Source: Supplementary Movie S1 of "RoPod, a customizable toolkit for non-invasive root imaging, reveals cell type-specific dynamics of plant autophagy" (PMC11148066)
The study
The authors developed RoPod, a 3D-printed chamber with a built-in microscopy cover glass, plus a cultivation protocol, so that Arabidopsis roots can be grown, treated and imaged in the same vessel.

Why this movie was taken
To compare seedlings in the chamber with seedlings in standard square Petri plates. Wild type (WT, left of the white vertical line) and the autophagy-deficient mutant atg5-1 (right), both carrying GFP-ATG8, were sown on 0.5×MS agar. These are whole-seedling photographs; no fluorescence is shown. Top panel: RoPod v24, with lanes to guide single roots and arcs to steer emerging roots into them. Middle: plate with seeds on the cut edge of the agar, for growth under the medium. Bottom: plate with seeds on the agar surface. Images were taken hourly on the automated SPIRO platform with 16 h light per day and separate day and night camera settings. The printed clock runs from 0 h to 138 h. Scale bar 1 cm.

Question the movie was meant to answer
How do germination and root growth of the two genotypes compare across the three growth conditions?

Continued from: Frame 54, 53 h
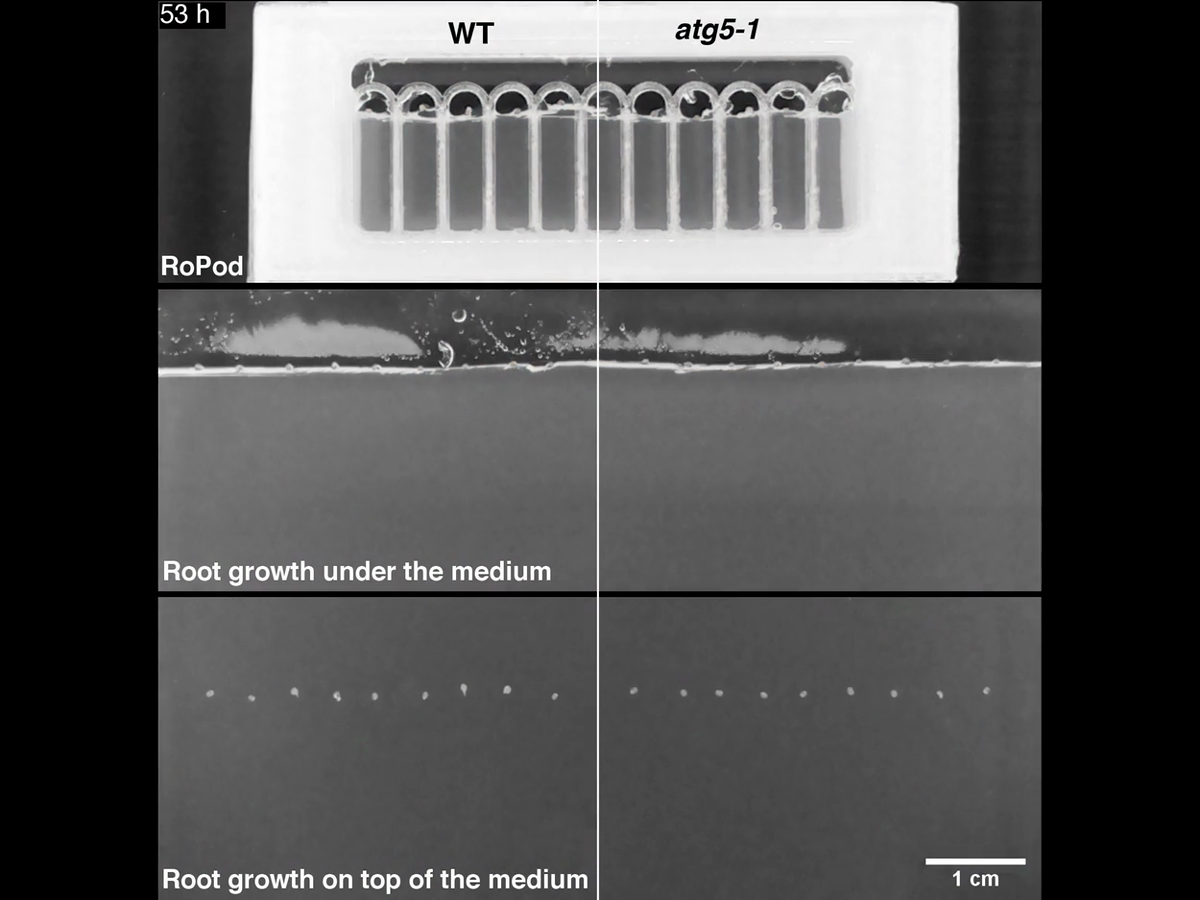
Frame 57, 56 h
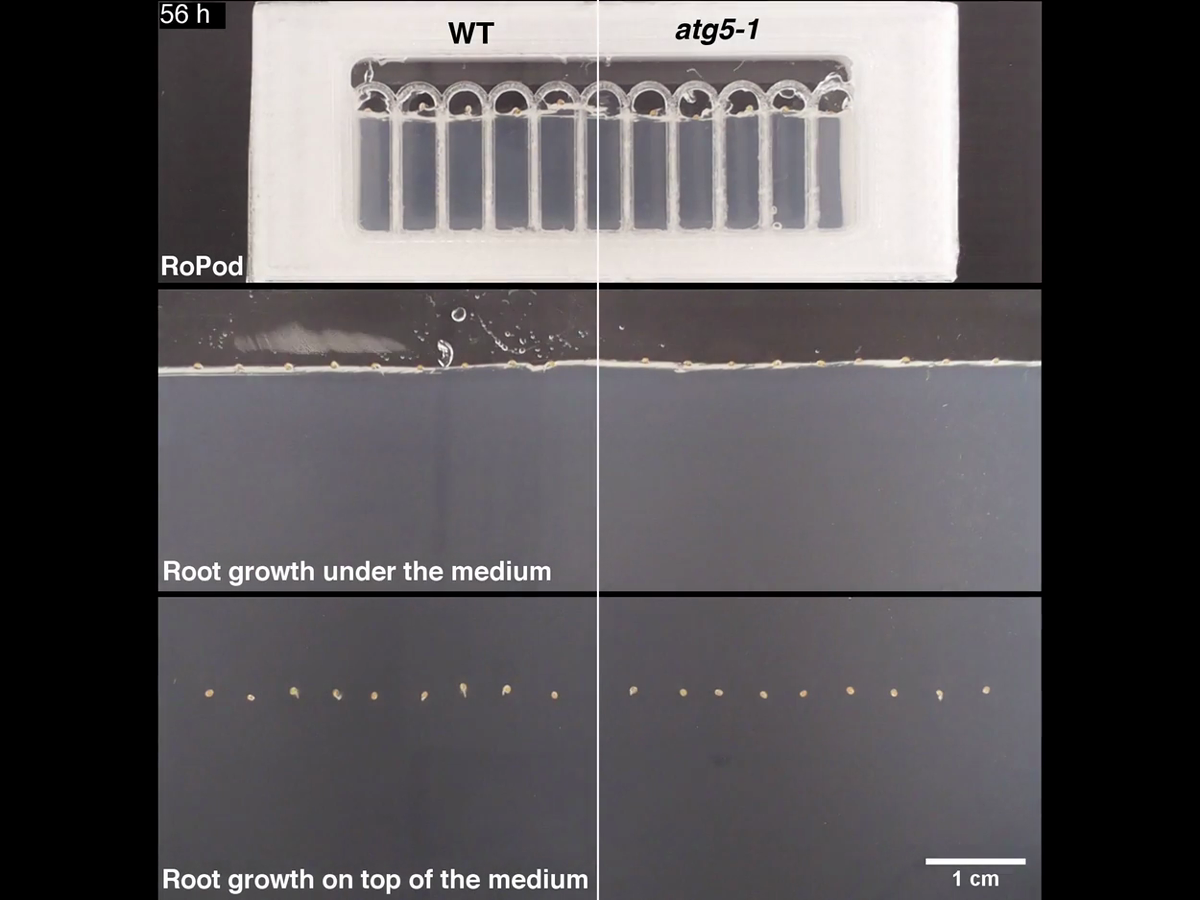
Germination is now clear in both genotypes as radicles push out of the seeds on the agar surface. Five wild-type seeds (third, fourth, sixth, seventh and eighth) and two atg5-1 seeds (first and eighth) carry a pale radicle beyond the tan coat. The eighth mutant radicle has lengthened gradually overnight, and the first has turned from a corner into a short tip since about 53 h. The third wild-type embryo already looks yellow-green through its coat, possibly the earliest sign of chlorophyll.

These embryos probably still grow by water-driven expansion of existing cells, supported by stored reserves; emergence during the night fits germination already committed by earlier light. Wild type is slightly ahead, but such small counts cannot separate an ATG5 effect from seed-lot variation. The mutant radicles show that ATG5 is not strictly required for emergence.

At the cut edge, several wild-type seeds have put out a radicle and the tip of the fifth just reaches below the edge, while among the mutants only the fourth shows a pale tip. No root has entered the RoPod lanes.

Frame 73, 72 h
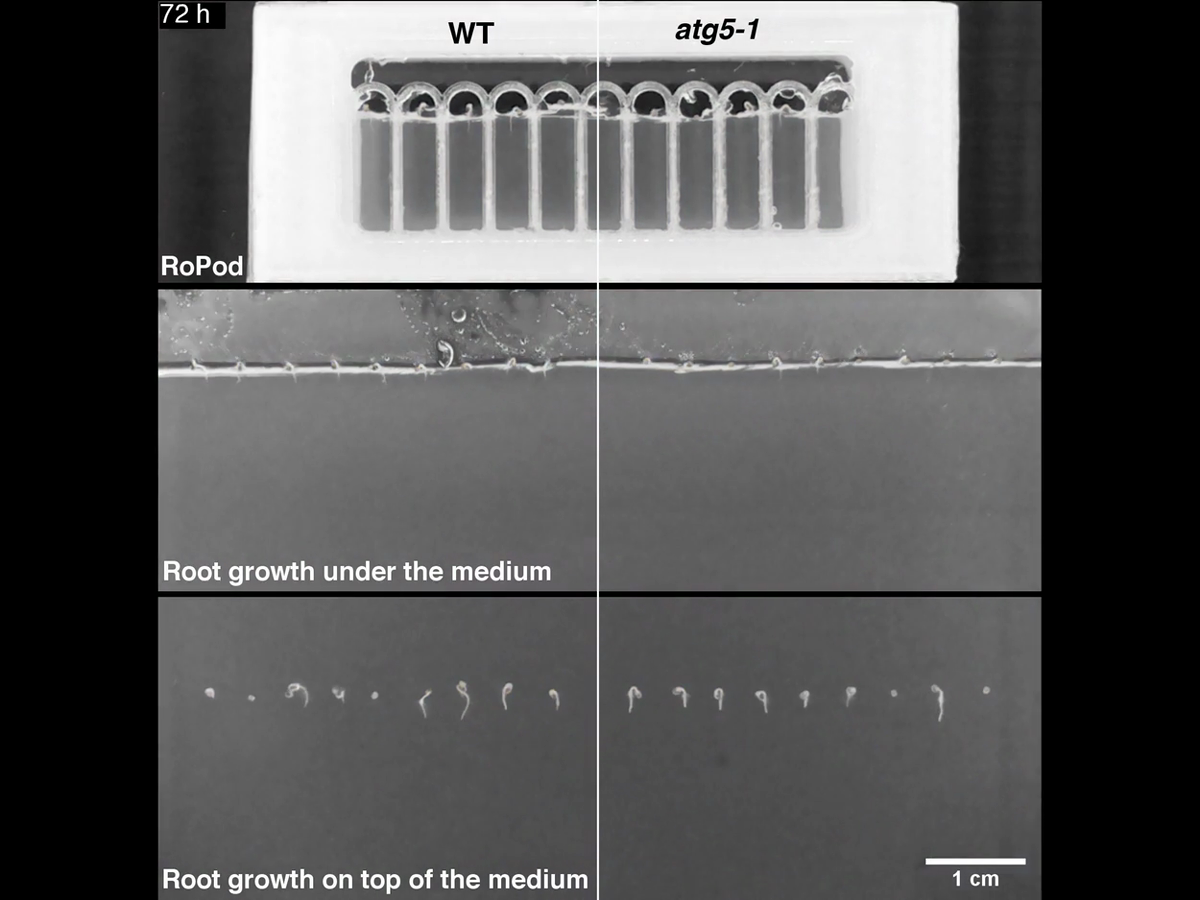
Both genotypes have moved from germination into early root growth during this light period. On the agar surface, about six of nine wild-type and seven of nine atg5-1 seeds now have a radicle, so the slight wild-type lead at 56 h has not lasted; in other work atg5-1 seeds also germinate at the wild-type rate [PMC8999498]. The eighth atg5-1 seedling elongates steadily to nearly 3 mm, close to the longest wild-type root, the seventh.

Growth probably now combines new cells from the root meristem with their expansion, fuelled mainly by stored oil. Several axes bend just outside the coat and then run downward, as expected of gravitropism. The fourth wild-type seedling, the first to emerge, spent about twelve hours curled against its seed, but from about 69 h its tip turns down and grows again. The seventh wild-type embryo begins to green inside its coat.

In the agar, wild type leads: five or six of its cut-edge roots extend below the edge against two mutant roots. In the RoPod, three wild-type roots and one mutant root have entered their lanes by about a millimetre. Losing ATG5 causes no obvious early defect in elongation, probably because reserves still suffice.

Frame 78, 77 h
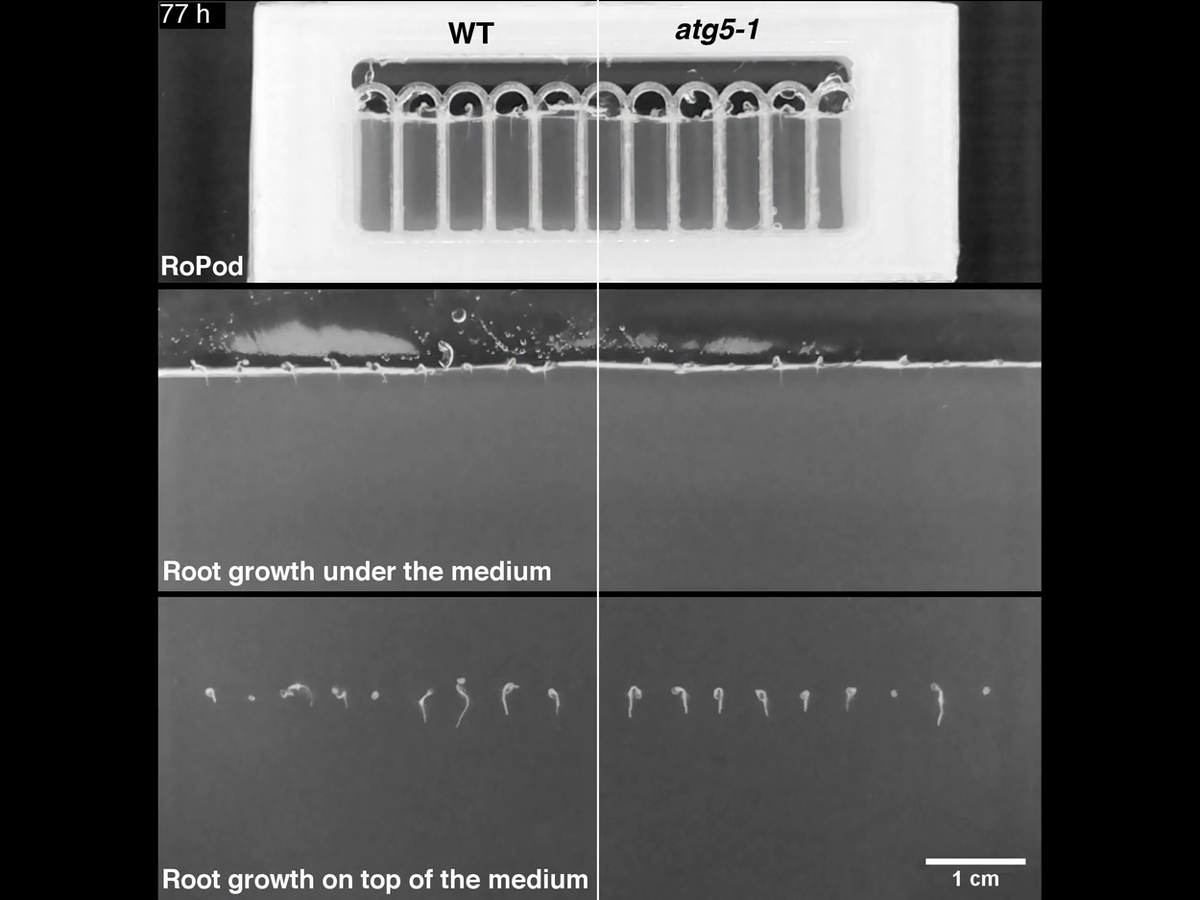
Seedlings of both genotypes keep growing through their third recorded night, so stored reserves rather than current photosynthesis are probably paying for it. On the agar surface, the seventh wild-type root gains about 0.9 mm in five hours, the eighth atg5-1 root about 0.4 mm, and most siblings of both lines 0.3-0.6 mm. Most mutant roots move more slowly than during the light period just ended, while wild-type leaders hold their pace. With so few roots, and with bending hypocotyls shifting the tips, this is only a weak hint that darkness costs atg5-1 more.

The fourth wild-type root, curled until late in the light period, now runs straight down by about 0.6 mm, its gravitropism intact. The first wild-type seed has a short radicle, bringing both genotypes to about seven of nine germinated; the second and fifth wild-type and the seventh and ninth atg5-1 seeds remain compact. The third wild-type seedling changes the curve of its axis more than its length, probably through uneven growth on its two sides.

Roots below the cut edge and at the RoPod lane entrances deepen slightly, the three wild-type lane roots to about 2 mm and the mutant one to about 1.5 mm.

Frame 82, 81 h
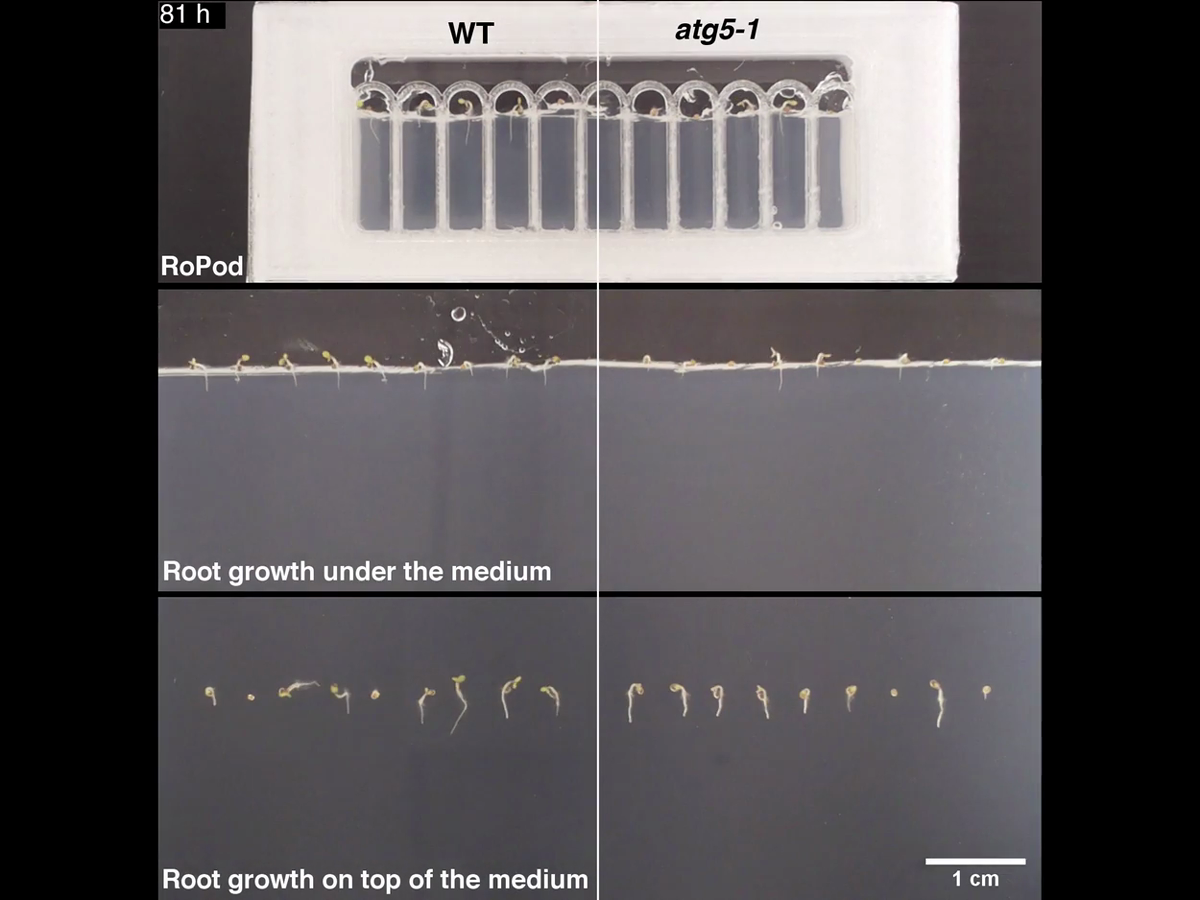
Wild-type seedlings are now turning from reserve-fed embryos toward photosynthesis. As the fourth recorded light period begins (79-80 h), several on the agar surface and most of the leading ones on the cut edge show greening cotyledons, some freed from the seed coat. In other work, light drives the chlorophyll synthesis this needs. Part of the greening predates the night: the seventh surface seedling was already tinted inside its coat late in the previous light period.

Most atg5-1 seedlings still look tan and coat-bound, though one under a RoPod arc is greening. The mutant therefore seems to lag in cotyledon release, perhaps through slower reserve turnover, since atg5 mutants are reported to break down storage oil less well [PMC10663143], but seed-lot differences could do the same.

Roots hint likewise: the seventh wild-type root gains nearly 1 mm and the fourth over half that, the eighth atg5-1 root far less. Wild type also has more roots below the cut edge, and three in RoPod lanes (about 2.5 mm) against one mutant root (nearly 2 mm). Yet the ninth atg5-1 seed now shows a short radicle, bringing the mutant to about eight of nine germinated. The third wild-type axis swings sideways as it straightens, its root not anchored in the agar.

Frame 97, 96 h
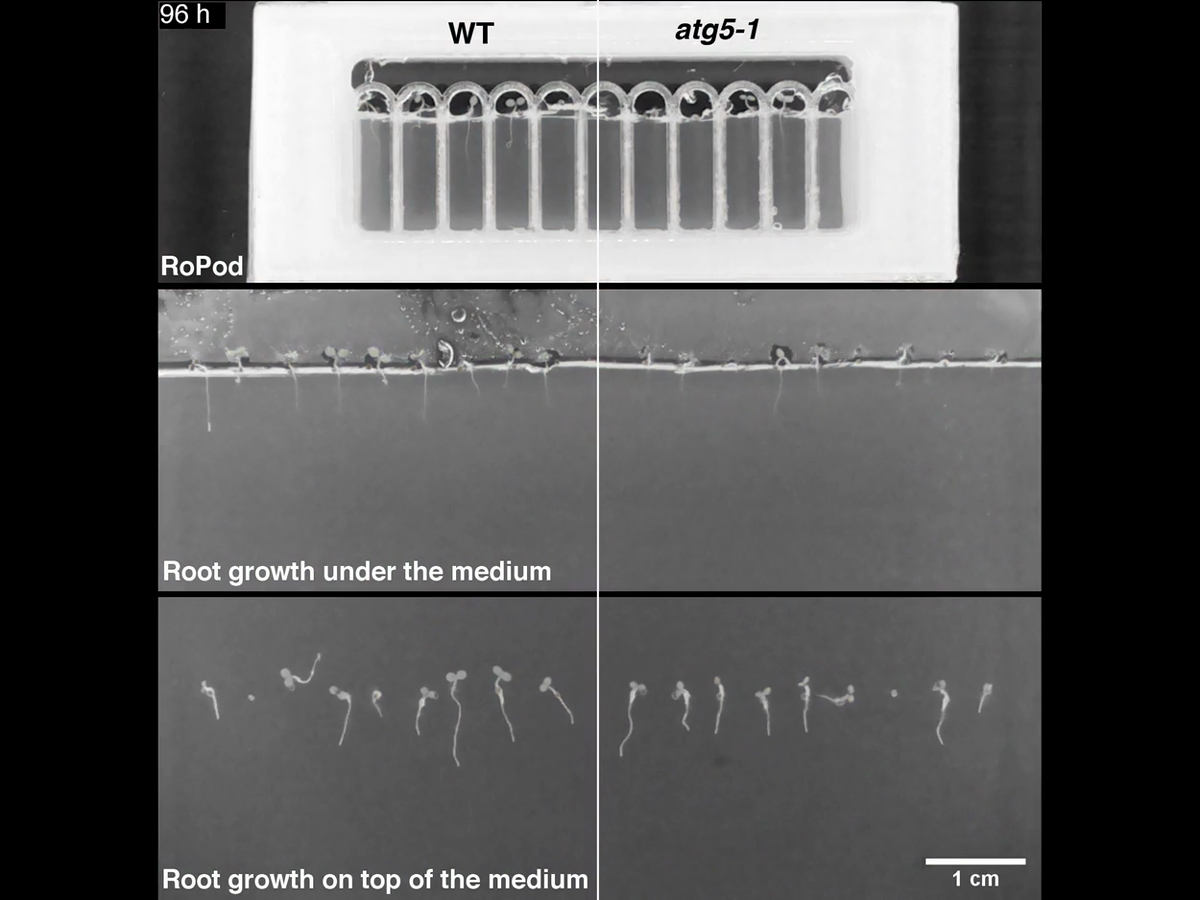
Seedlings of both genotypes establish during this light period, opening cotyledons as their roots speed up. Most wild-type surface seedlings spread green cotyledons. Five of eight atg5-1 siblings push out smaller, yellow-green ones by 94 h, often with the coat still ringing them; the third and ninth stay tan. The lag is therefore a delay, not a block, perhaps from slower reserve turnover or seed-lot variation.

The fourth and seventh wild-type and first atg5-1 roots each gain about 3 mm in 15 h, as expected of maturing elongation zones; most others of both lines gain 1.3-2.4 mm. All nine wild-type cut-edge roots but only about six mutant ones now reach below the edge. One wild-type root turns bright just behind its tip at 94-96 h, probably emerging from the agar onto its surface.

In the RoPod, the leading wild-type roots reach about 4.5 mm and the mutant root about 4 mm. The fourth wild-type lane root stops descending and winds into a tight loop (84-94 h), perhaps after its tip met resistance.

The fifth wild-type seed has germinated, making about eight of nine in each line. The third wild-type root swings upward by 83 h and the sixth atg5-1 seedling tips sideways by 91 h, probably because unanchored roots are lifted as the axes straighten. Night imaging returns by 96 h.

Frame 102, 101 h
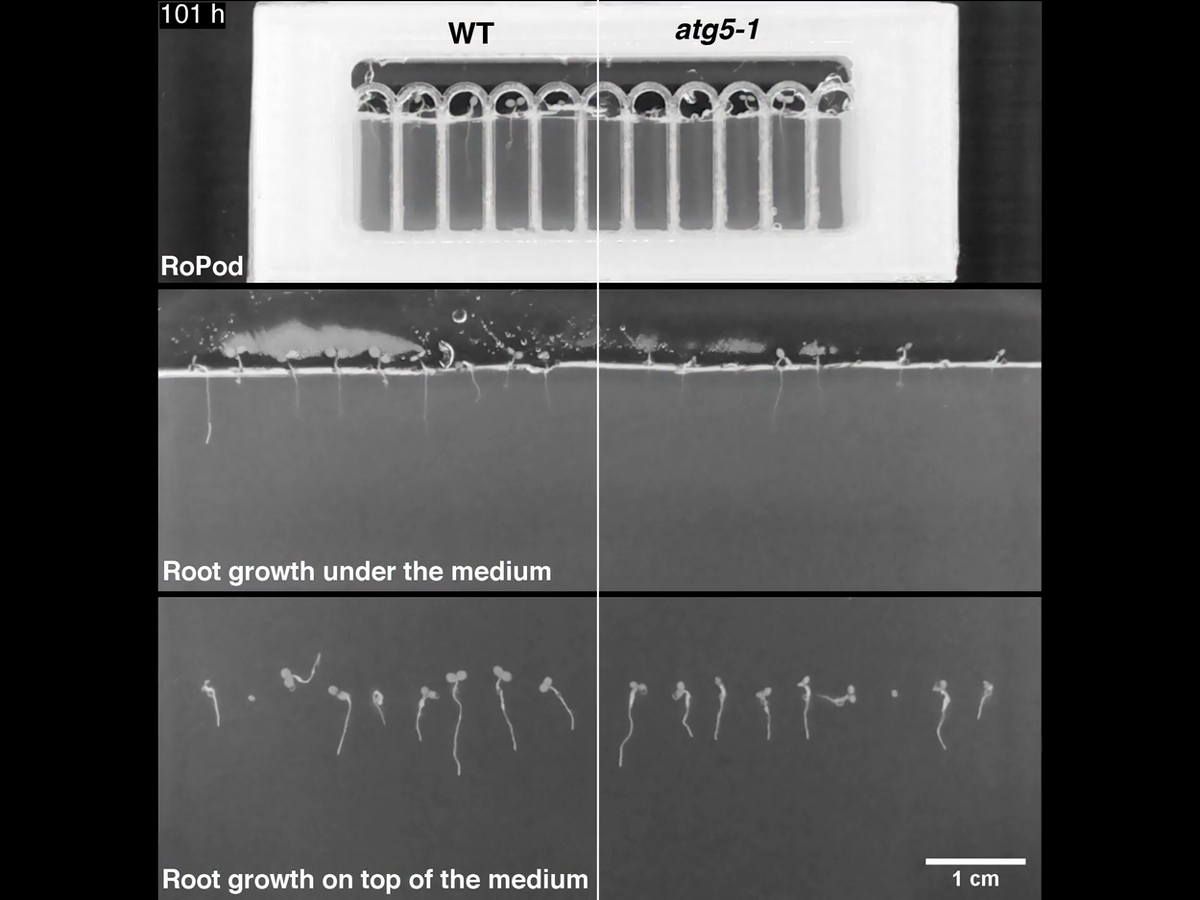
Seedlings of both genotypes keep lengthening their roots through this part of the night, with at most a modest slowdown. On the agar surface, the fourth and seventh wild-type and first atg5-1 roots each gain about 0.9-1 mm in five hours, slightly below their average over the previous 15 h. The eighth atg5-1 root gains about 0.6 mm and most siblings 0.4-0.9 mm. For the seventh wild-type root this equals its pace in the previous night; the first mutant root has doubled its own. Meristems and elongation zones have probably matured, paid for by leftover oil plus sugar or starch made by the green cotyledons. In other work, autophagy helps supply carbon at night; the best mutant root shows little cost here.

Roots enclosed in the agar advance about 1 mm in the leading wild type and nearly as much in the longest mutant. The wild-type root that came out of the agar just before this night now grows bright and wavy, like the surface roots. Change in the RoPod lanes is hard to measure in night images. The third wild-type and sixth atg5-1 seedlings remain tipped over, and one seed per line on the surface is still ungerminated.

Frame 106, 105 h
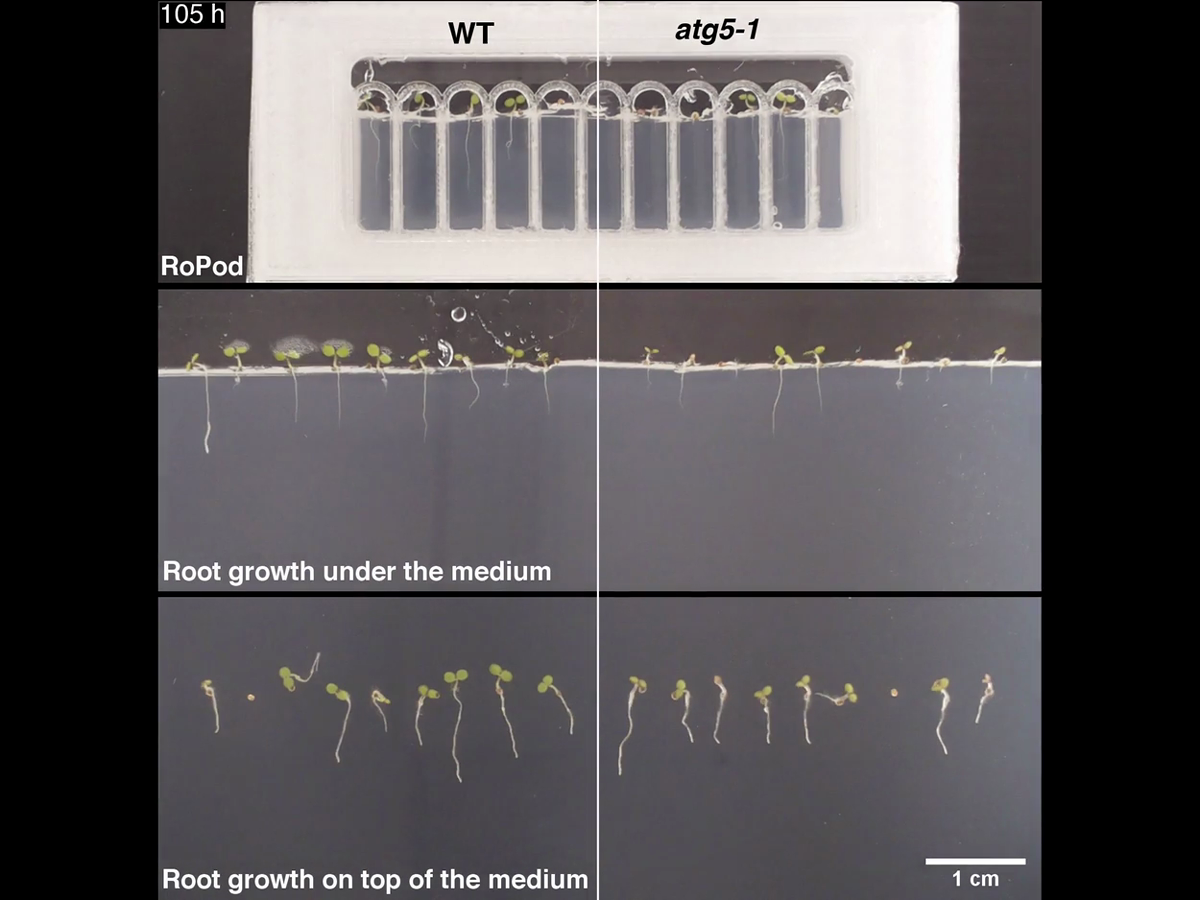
Seedlings of both genotypes finish another night of root growth and enter their fifth recorded light period (103-104 h) with more photosynthetic tissue exposed. On the agar surface, six of eight germinated atg5-1 seedlings now show green cotyledons, several still carrying coat remnants; the third and ninth remain tan. The mutant's lag has narrowed, which supports a delay rather than a block. Because Arabidopsis needs light to make chlorophyll, most of this pigment probably formed before the night, and continued cotyledon expansion out of the coats helped expose it.

The seventh wild-type and first atg5-1 surface roots gain about 0.7 and 0.9 mm in four hours. Averaged over the anchored roots, the night pace lies about a tenth below the late-day pace in wild type and a fifth below in atg5-1, so darkness costs both lines a little and perhaps the mutant more.

The unanchored third wild-type root, pointing upward, now shows a thin strand hanging from near its tip, probably its growing end bending back down. At the cut edge wild type has more and deeper roots. In the RoPod, two wild-type roots reach about 6 mm and one mutant root is close behind (5-6 mm), while the wild-type root that looped resumes its descent. The other mutant lanes show little, probably because those seedlings established late.

